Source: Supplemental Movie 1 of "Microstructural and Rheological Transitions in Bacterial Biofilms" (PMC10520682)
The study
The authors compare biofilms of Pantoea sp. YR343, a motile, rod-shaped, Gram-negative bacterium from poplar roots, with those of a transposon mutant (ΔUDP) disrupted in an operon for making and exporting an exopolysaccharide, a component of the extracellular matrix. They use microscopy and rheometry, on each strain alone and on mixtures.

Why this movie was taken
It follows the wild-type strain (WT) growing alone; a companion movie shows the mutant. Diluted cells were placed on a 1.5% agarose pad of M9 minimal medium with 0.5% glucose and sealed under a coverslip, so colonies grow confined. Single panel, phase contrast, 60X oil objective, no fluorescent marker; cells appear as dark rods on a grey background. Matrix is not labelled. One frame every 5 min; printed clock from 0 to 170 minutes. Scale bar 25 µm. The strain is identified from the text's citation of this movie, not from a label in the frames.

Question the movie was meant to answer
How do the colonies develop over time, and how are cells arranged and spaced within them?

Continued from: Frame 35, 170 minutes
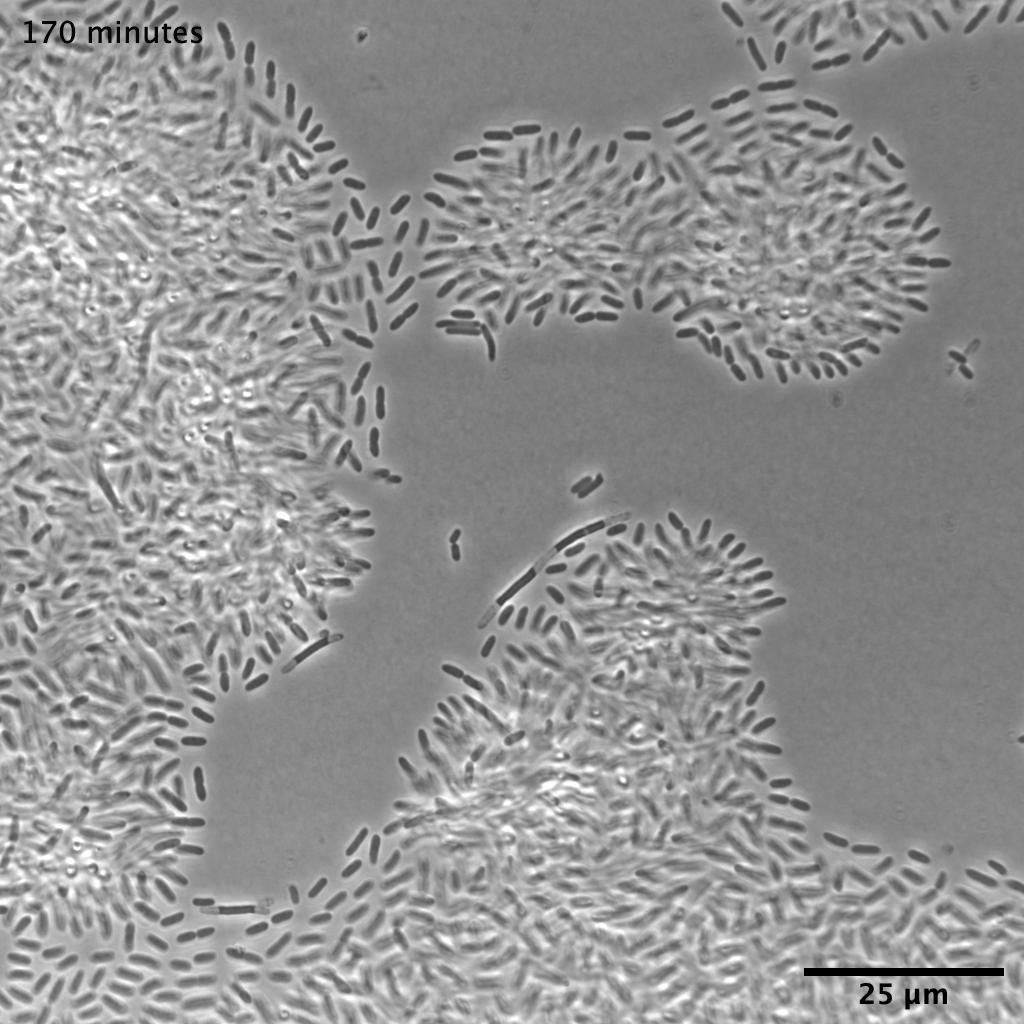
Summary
Each founder family of Pantoea sp. YR343 turns cell elongation and division into spreading, and contact pushing, surface confinement and perhaps secreted matrix rearrange its rods. From 0 to 50 minutes, small groups grow as mostly single-layered, locally aligned patches, with a doubling time near 50 minutes in one chain and one colony's area. The largest colony's interior turns pale and streaky by 50 minutes, and mid-sized colonies follow by 75–100, while smaller groups stay sharp. This order fits crowding that tilts central cells or pushes them into a second layer, as *E. coli* does near the colony centre under agarose (PMC4208374). From about 85–100 minutes families collide, and by 125 four patches form a chain. Rods then blur and overlap at the borders, so growth probably pushes cells over or under one another. By 170 minutes one connected network covers about 60% of the field, with hazy interiors and thin margins of loosely spaced rods. A few border cells elongate without dividing, bend and develop pale ends, and several isolated pairs do not grow at all.

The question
The movie answers colony development clearly and arrangement and spacing only partly. Colonies begin as compact, locally aligned groups (0 and 50 minutes), loosen and probably become multilayered (100), then merge (125 and 170). Neighbouring rods nearly touch at first, their centres roughly 1 µm apart; many sharp rim cells later stand about 2–3 µm apart. Rim rods mostly lie along the edge at the start, point outward about twice as often as along it by 125 minutes and three times as often by 160, then become more mixed at 170. Interior spacing cannot be measured reliably through the haze. In the companion mutant movie, rods stay closely packed and mostly in one sharp layer through 170 minutes, with edge rods along the border. That supports a role for the exopolysaccharide in the loosening and outward order, but the mutant's rods also look shorter, and matrix is unlabelled in both, so tilting, liquid or motility could still contribute.

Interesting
1. Long undivided rods develop pale ends around dark segments: the bowed colony's border cells from 85–90 minutes, the isolated rod from 145, and a similar rod at the lower front by 160. Darkened bodies in the bowed cells favour cytoplasm shrinking inside the envelope. One cell that was already shrunken at 0 minutes refills its envelope by about 120, so the state can be reversible. In *E. coli*, osmotic shock pulls cytoplasm from the poles, and it must re-expand before growth (PMC3325977). The pattern is clear, its cause here uncertain. Cytoplasmic GFP, a membrane dye, propidium iodide and an SOS reporter could separate shrinkage, death and DNA damage.

2. Isolated pairs stay arrested, without measurable lengthening, while nearby families multiply. Damage, dormancy or failed lag exit could explain this; I am confident of the arrest but not of its cause. Viability staining, a growth reporter and fresh medium could test recovery.

3. Spreading accelerates late: the upper right family's area rises about 1.4-fold per 25 minutes up to 100 minutes, but 1.6–1.7-fold from 145 to 170. In *E. coli*, area growth slows once a second layer forms (PMC4208374), so here something more than offsets stacking. Total colony area in the mutant movie slows instead. Stacked cells may be re-entering the plane, or matrix or motility may help. Confocal tracking of wild-type, ΔUDP and flagellar-mutant cells would discriminate.

